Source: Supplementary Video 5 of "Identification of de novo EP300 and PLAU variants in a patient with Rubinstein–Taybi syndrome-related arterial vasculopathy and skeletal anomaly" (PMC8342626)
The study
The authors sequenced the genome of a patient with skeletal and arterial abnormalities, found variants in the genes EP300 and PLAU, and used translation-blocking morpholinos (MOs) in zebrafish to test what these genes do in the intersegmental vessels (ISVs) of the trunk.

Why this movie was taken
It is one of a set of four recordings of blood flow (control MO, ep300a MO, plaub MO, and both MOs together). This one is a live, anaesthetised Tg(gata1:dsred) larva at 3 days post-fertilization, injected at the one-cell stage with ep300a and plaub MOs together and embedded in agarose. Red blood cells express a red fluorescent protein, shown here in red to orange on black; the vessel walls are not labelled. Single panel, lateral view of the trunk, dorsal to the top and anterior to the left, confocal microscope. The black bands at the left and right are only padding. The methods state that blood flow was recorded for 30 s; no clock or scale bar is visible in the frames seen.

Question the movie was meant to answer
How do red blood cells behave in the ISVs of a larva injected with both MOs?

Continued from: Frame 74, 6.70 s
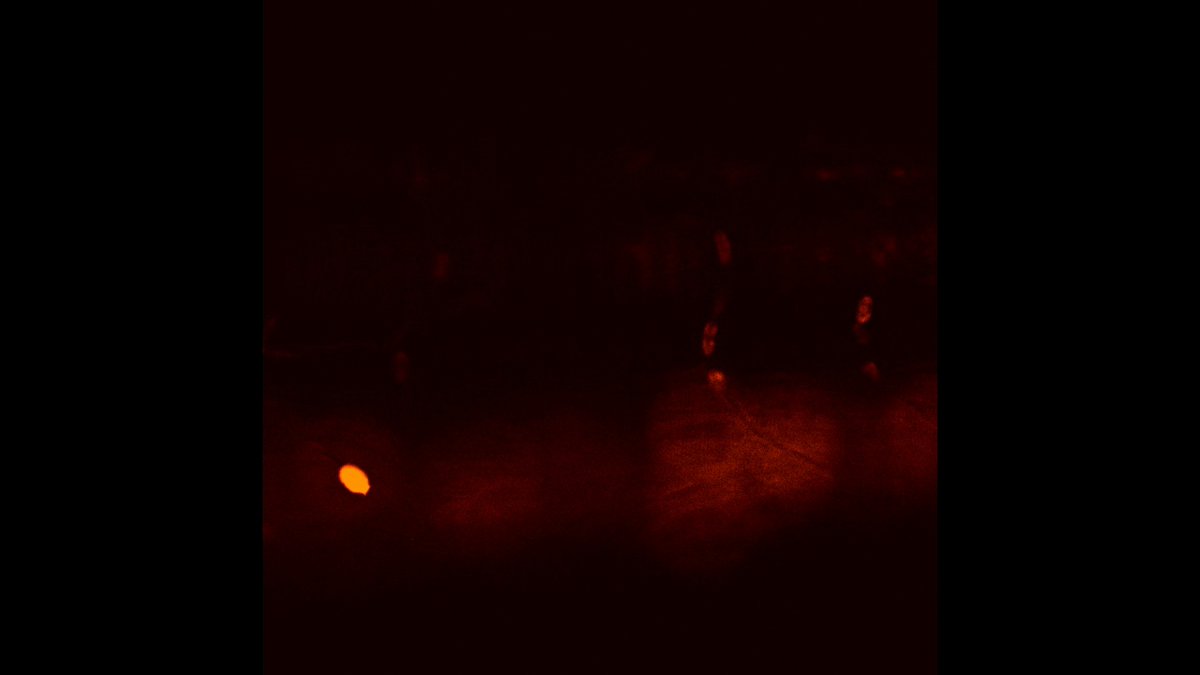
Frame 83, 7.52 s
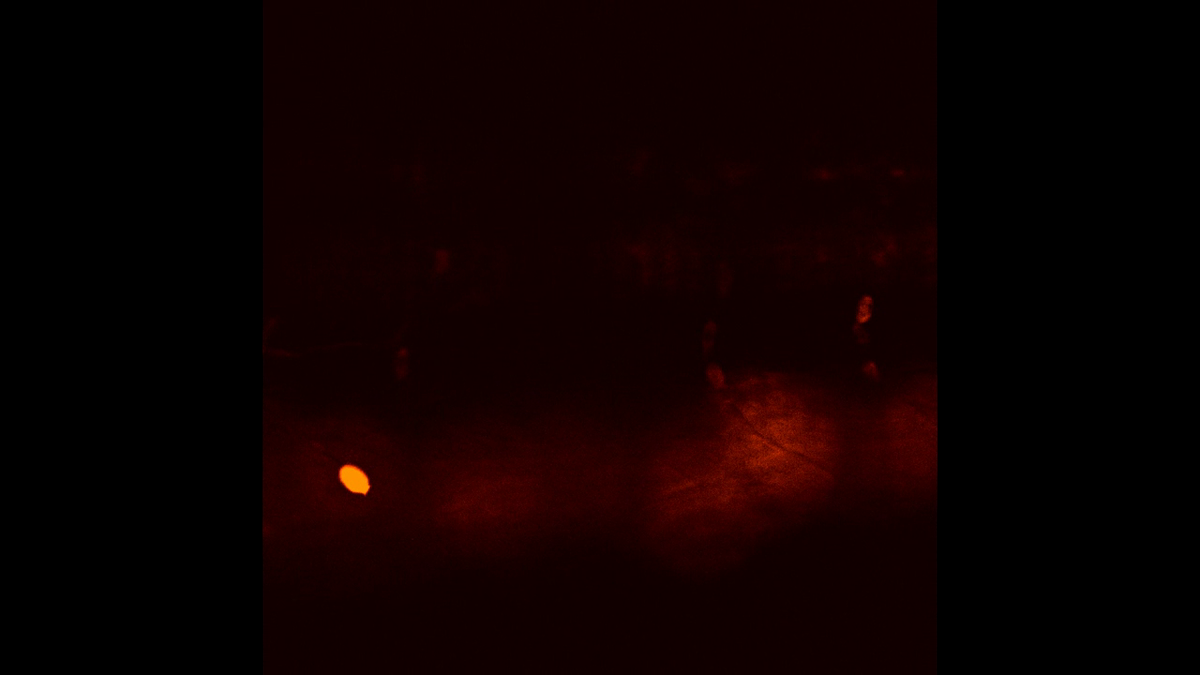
The nearer posterior ISV keeps draining, with successive erythrocytes taking the same turn toward the axial vessel. The foreshortened leader narrows to a streak pointing tailward and ventrally, then vanishes. The second cell descends about a cell length, tilts tailward and takes its place, so the vessel sets this turn. The bend probably follows the chevron-shaped boundary between muscle segments, perhaps the fixed oblique line just beyond it. The two cells behind also descend but dim, probably leaving focus. The column slows modestly in the second half, possibly a damped, delayed echo of the arterial slowdown.

The anterior ISV's lower two cells still only creep dorsally. The highest fades near the back, so it may have left the optical section or joined the dorsal vessel. The hazy patch's trailing edge retreats tailward by about two cell lengths while its far edge stays fixed. This makes the single-cell aortic reading less certain, because stationary tissue may shape the patch. The most posterior ISV remains stalled.

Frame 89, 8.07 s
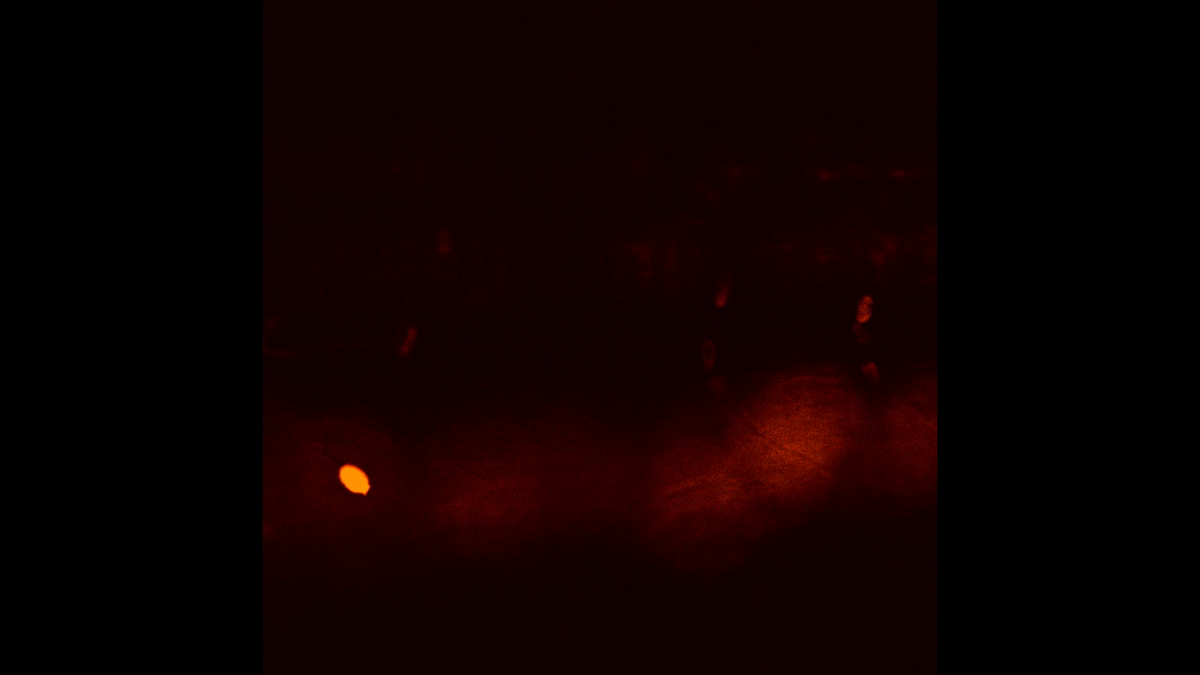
The anterior ISV resumes its dorsal flow. Its two visible erythrocytes barely move until about 7.7 s, then climb together by roughly two-thirds of a cell length. The lower narrows, brightens and tilts tailward where both earlier cells did, confirming that the vessel sets this turn. About two seconds separate this restart from the last, several times the half-second surges seen earlier in the disc. Single heartbeats therefore do not explain it; slowly varying resistance or cardiac output fits better.

The hazy patch merges into one bright disc, then its far edge advances tailward by under a cell length. A mobile defocused body probably slid across a stationary one, which explains the fixed edge seen before and revives the moving-erythrocyte reading.

The nearer posterior ISV keeps draining by about half a cell length: the lowest cell fades at the turn, while the uppermost brightens into focus. The most posterior ISV remains stalled.

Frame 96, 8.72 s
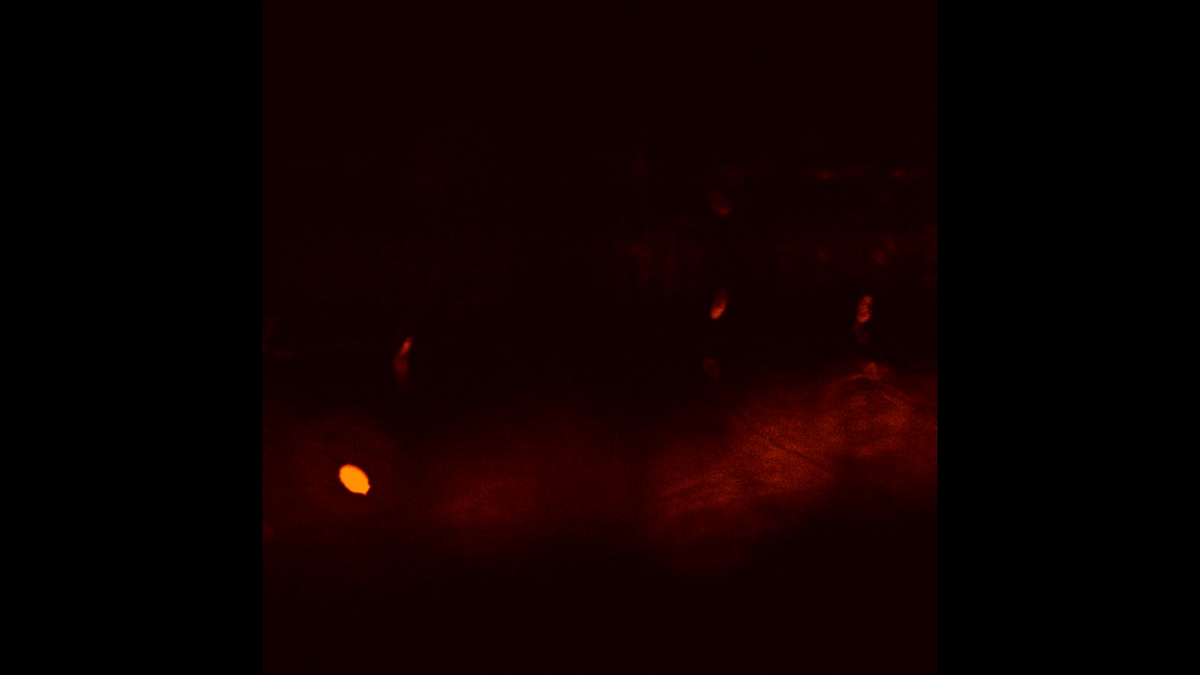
The anterior ISV strengthens its dorsal flow and takes in another erythrocyte. Its two visible cells climb and fade by about 8.4 s, probably leaving the optical section. A new cell then appears above the axial region and climbs roughly a cell length in about 0.3 s, bending and brightening tailward at the same turn. The earlier creep was therefore reversible, unlike a fixed blockage.

The nearer posterior ISV drains more slowly, its two clear cells descending by only a third to half a cell length. The lowest trace disappears near the turn, while a faint erythrocyte comes into view high in the vessel and moves ventrally, showing that its dorsal supply continues.

The defocused disc separates from the stationary haze and reaches the base of the most posterior ISV. It keeps a pace of two to three cell lengths per second, much as it did while the anterior ISV crept, so this restart brings no matching jump in axial flow. That points to resistance within the anterior vessel or at its dorsal outlet, although the disc's identity remains uncertain. The stalled cells do not move, which still favours a local obstruction; the brighter lowest spot probably reflects overlap with the disc.

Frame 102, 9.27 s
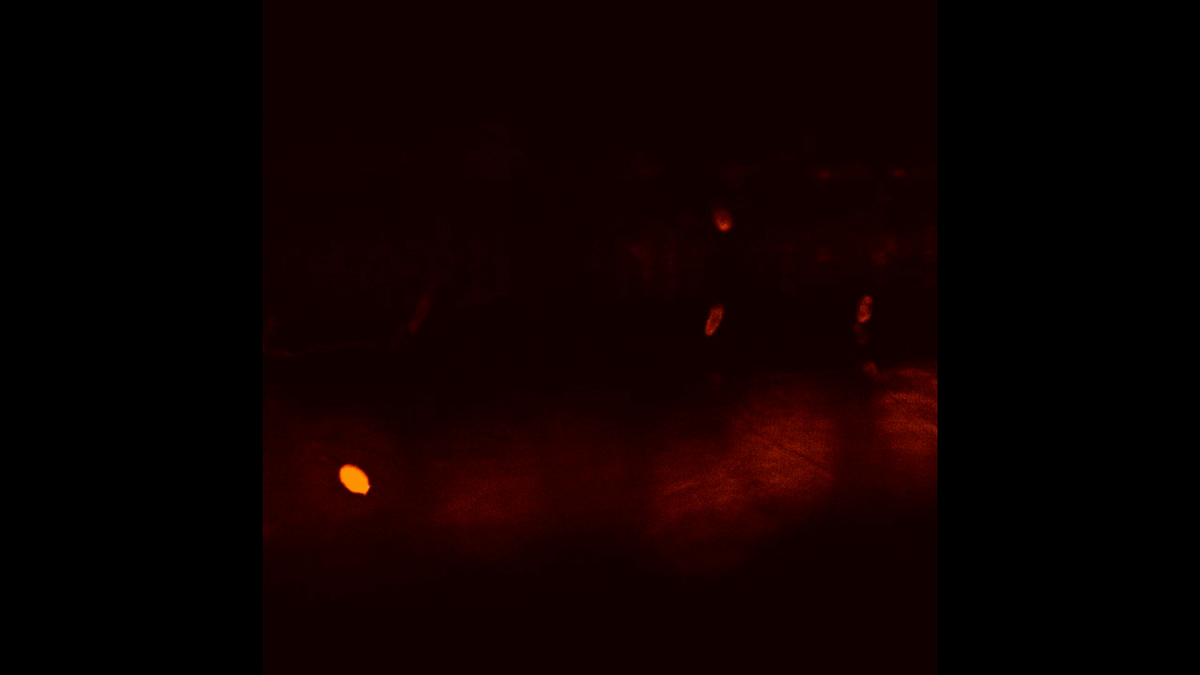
The anterior ISV keeps carrying blood dorsally: its erythrocyte follows the tailward turn for about one cell length, then dims at the level where earlier cells left the optical section. No follower is visible, so supply remains sparse.

The nearer posterior ISV barely drains until about 9.0 s, then quickens, its two clear cells each descending about half a cell length overall. This pickup trails the arterial restart, as a damped, delayed pulse might, though this is one instance. The middle cell shows its dark centre again while the lowest fades at the turn.

As the defocused disc moves tailward past the base of the most posterior ISV, it briefly lights a fixed oblique line there, roughly parallel to the one in the stationary haze. Light from a deeper moving body, probably an aortic erythrocyte, may be picking out successive segment boundaries. Once the disc passes, the lowest spot in the stalled ISV dims but remains, supporting overlap as the cause of its brightening. The stalled cells do not move.

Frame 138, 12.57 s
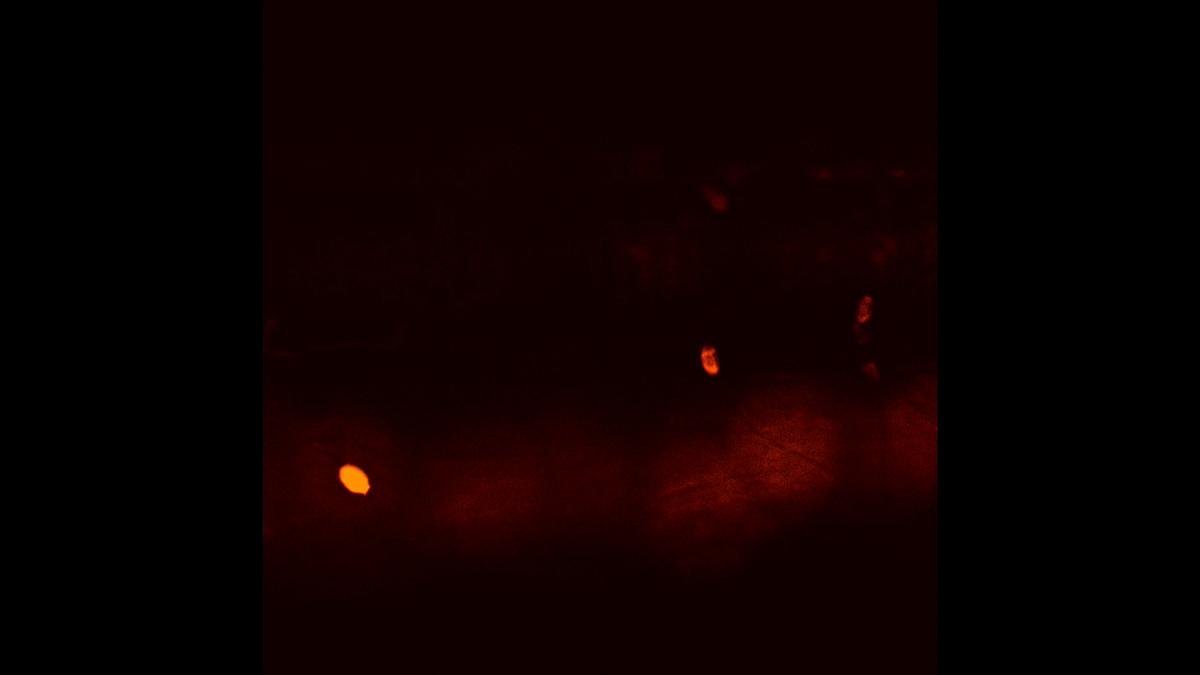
The nearer posterior ISV now drains faster. Its upper erythrocyte descends about four cell lengths, and its pace roughly doubles after about 10.4 s. It also passes the lower segment faster than the cell ahead of it did, so the gain is real and not just the vessel's slope in depth. That slope still shows: the cell fades mid-vessel, then returns bright from its leading end. The cell ahead fades at the turn by about 11 s.

The anterior ISV is in its steadiest flow so far: three more erythrocytes enter, at about 9.6, 10.2 and 11 s, and climb at two to three cell lengths per second, before the vessel is nearly empty of red cells from about 12.3 s. Plasma may still flow then, unseen. Along the back, faint cells move tailward through the dorsal longitudinal vessel, from above the anterior ISV to the top of the nearer posterior one, and a cell from this path enters that vessel from about 12 s. The two vessels are therefore probably in series, the arterial ISV feeding the venous one across two segments, so stronger arterial flow could drive the faster drainage.

The most posterior ISV stays stalled while its neighbour accelerates, which strengthens the case for a local obstruction. The defocused disc has moved out of view, leaving the fixed haze behind, which confirms the two are separate bodies.

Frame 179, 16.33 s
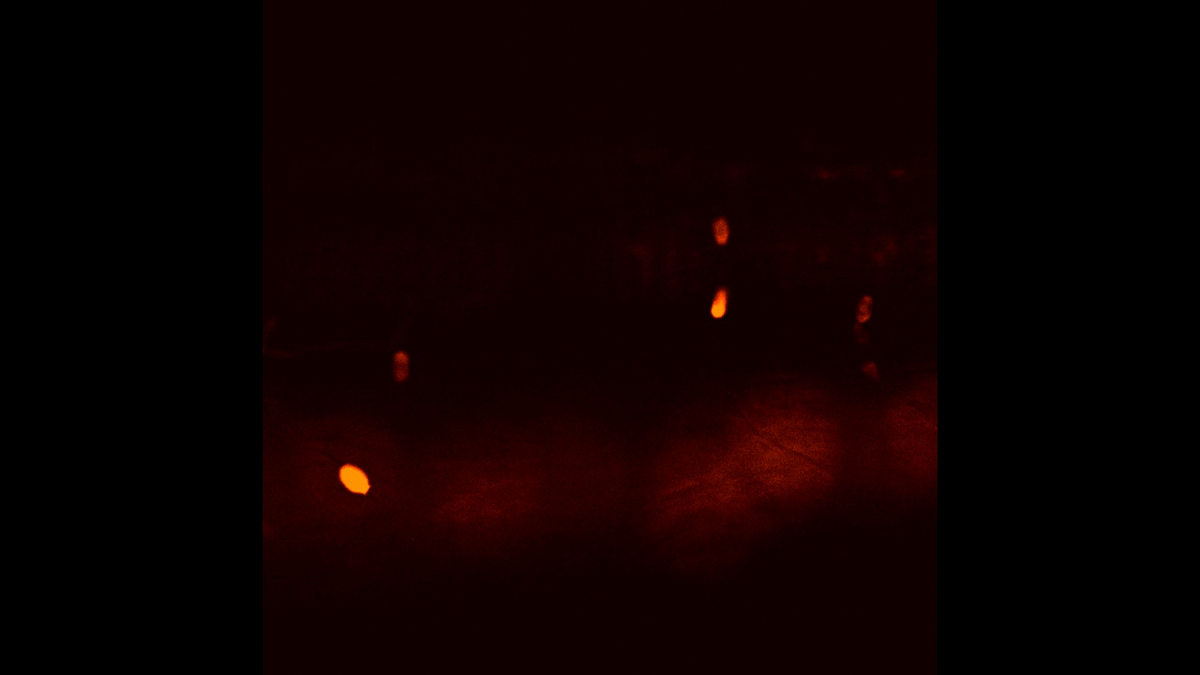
The faster drainage of the nearer posterior ISV does not last. Its upper erythrocyte descends at nearly two cell lengths per second until about 13.9 s, slows to roughly a quarter of that by 15 s, then partly recovers. A following cell enters high in the vessel and covers the same upper stretch about half as fast, so the slowing is real and not just the lumen sloping in depth. Driving pressure or resistance is probably fluctuating, so the earlier acceleration was temporary. The upper cell dims mid-vessel and returns bright from its leading end, as its predecessor did, while the lowest fades at the turn by 13.9 s.

The anterior ISV goes from its fastest transit yet to near-arrest. A faint erythrocyte enters at about 13.2 s and crosses the lower vessel at roughly five cell lengths per second, fading beyond the tailward turn by about 13.9 s. The next enters near 14.8 s, slows sharply within about half a second just above the axial region, and by 16.33 s has almost stopped. Supply and flow there are both intermittent, and this last cell may have lodged.

The most posterior ISV remains stalled.

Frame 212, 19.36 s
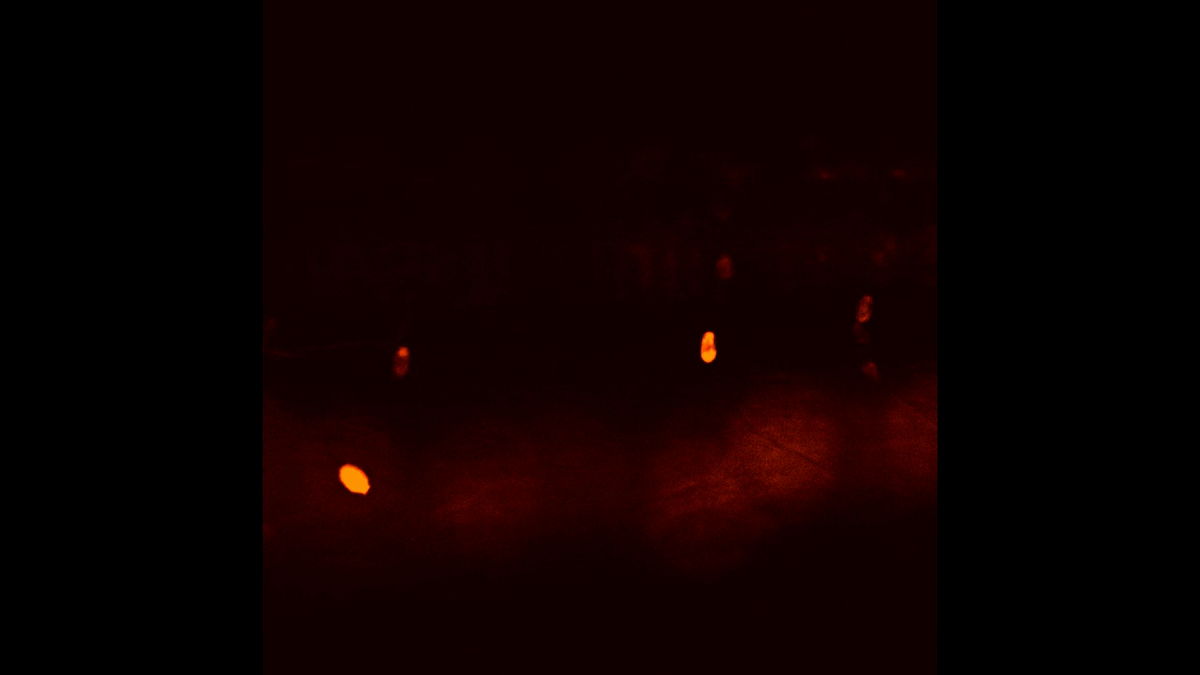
Flow weakens in both working ISVs. In the nearer posterior ISV, the lower erythrocyte descends nearly half a cell length by 16.9 s, then creeps at about a third to half a cell length per second, so the partial recovery noted earlier was brief. The cell behind slows with it, then lags, slightly widening their gap. Over the same period, the anterior ISV's single cell rises only about a sixth of a cell length and none follows it.

The axial flow has not run down with them. A very faint defocused body, probably an aortic erythrocyte, travels tailward past both vessels between about 16 and 18.8 s at some six cell lengths per second. High resistance or a lodged cell in the anterior ISV is therefore more likely than a failing heart. Because that vessel appears to feed the posterior one through the dorsal longitudinal vessel, its near-arrest could slow the venous column too.

The leading posterior cell develops a dark, waisted middle, probably as the flattened, nucleated cell turns in the lumen. The upper cell dims mid-vessel as its predecessors did. A faint spot high in the same vessel at the end is probably another erythrocyte arriving. The most posterior ISV remains stalled.

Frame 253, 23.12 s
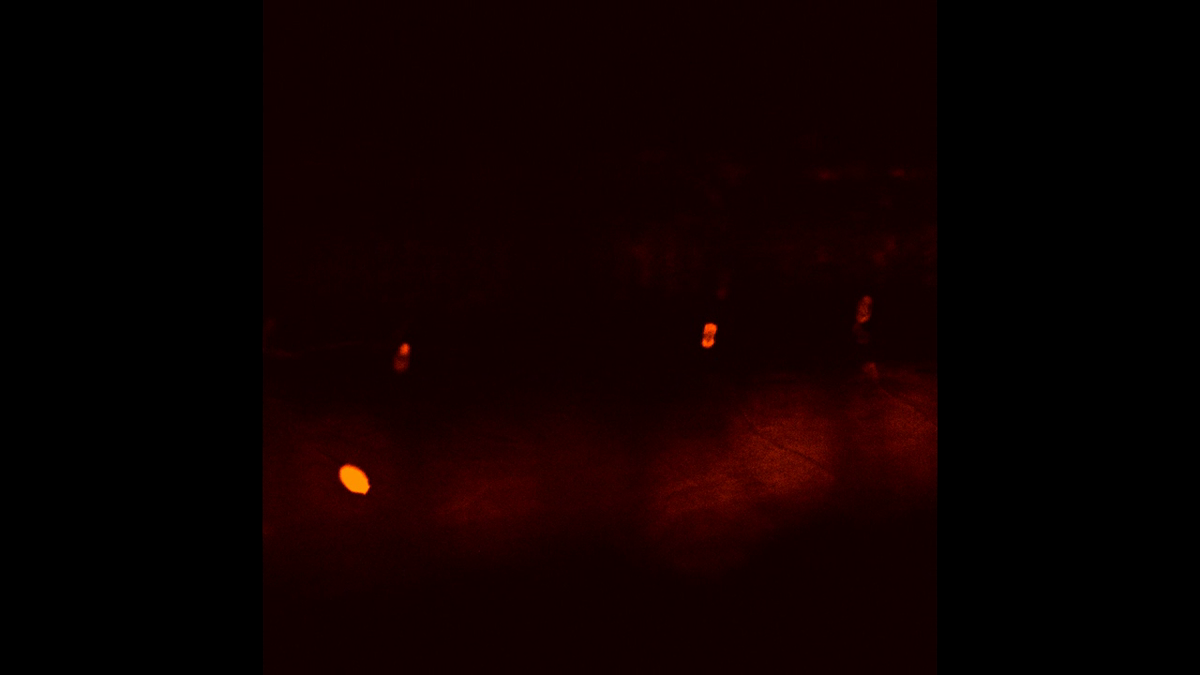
Drainage through the nearer posterior ISV recovers, so the weakening I described was temporary there. Its lead erythrocyte, which had been creeping, descends about a cell length by 20.64 s, then tilts tailward, dims at the usual turn and is gone by 22.48 s. The next two cells follow it ventrally by more than two cell lengths each. The upper of these speeds up late and sharpens into a bright, waisted cell at the level where its predecessors did. A faint trace ahead of it also descends, probably an erythrocyte in the deeper stretch of the sloping lumen.

The anterior ISV does not share this recovery: its lone cell rises only about an eighth of a cell length and none follows. Meanwhile a rounded, defocused body, probably an aortic erythrocyte, passes beneath the anterior ISV at about 20.3 s and reaches the most posterior one by 23.12 s, averaging about five cell lengths per second. The aorta is therefore still flowing past a nearly arrested vessel, which points to high local resistance. Ventral to that path, weak texture in the haze drifts headward at about half a cell length per second, as expected of slow return in the cardinal vein. With the anterior feeder nearly stopped, the posterior ISV must draw cells from another vessel, perhaps on the far side of the trunk.

The most posterior ISV remains stalled.

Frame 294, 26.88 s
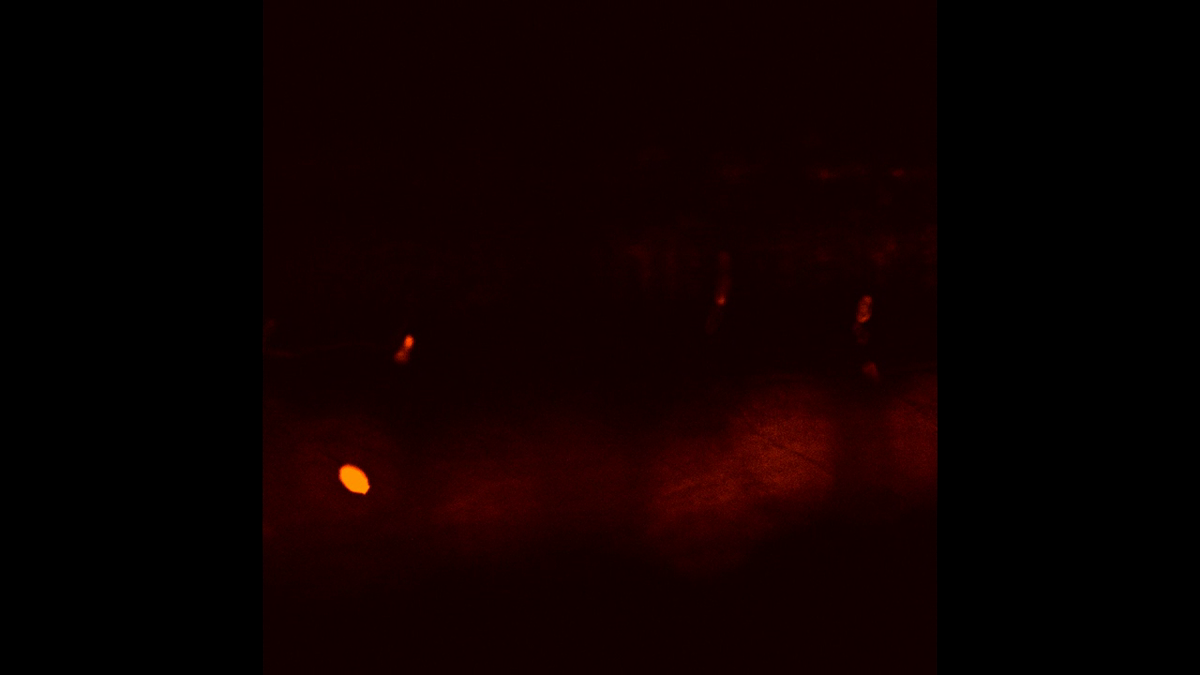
The nearer posterior ISV carries a denser column than earlier and sustains its recovered drainage until about 25.9 s. The lead erythrocyte descends at slightly over one cell length per second, tilts tailward at the usual turn and is gone by 25.6 s. The next follows at a similar pace and fades at the same turn by 26.24 s. At least two more enter high in the vessel, close together, then slow to roughly half a cell length per second and blur into a dim streak where the lumen probably slopes out of focus.

The anterior ISV's lone cell rises only about a quarter of a cell length, mostly late, as it starts the familiar tailward tilt. Its lumen therefore still admits slow movement, though high resistance or weak drive probably limits it. Since it passes almost nothing, the cells reaching the posterior ISV probably come by another dorsal route.

The defocused body moves on tailward from the base of the most posterior ISV, where it lit the oblique boundary as the earlier disc did, and leaves the field within about 0.4 s. This supports continuing axial flow. The cells in that ISV remain stalled.

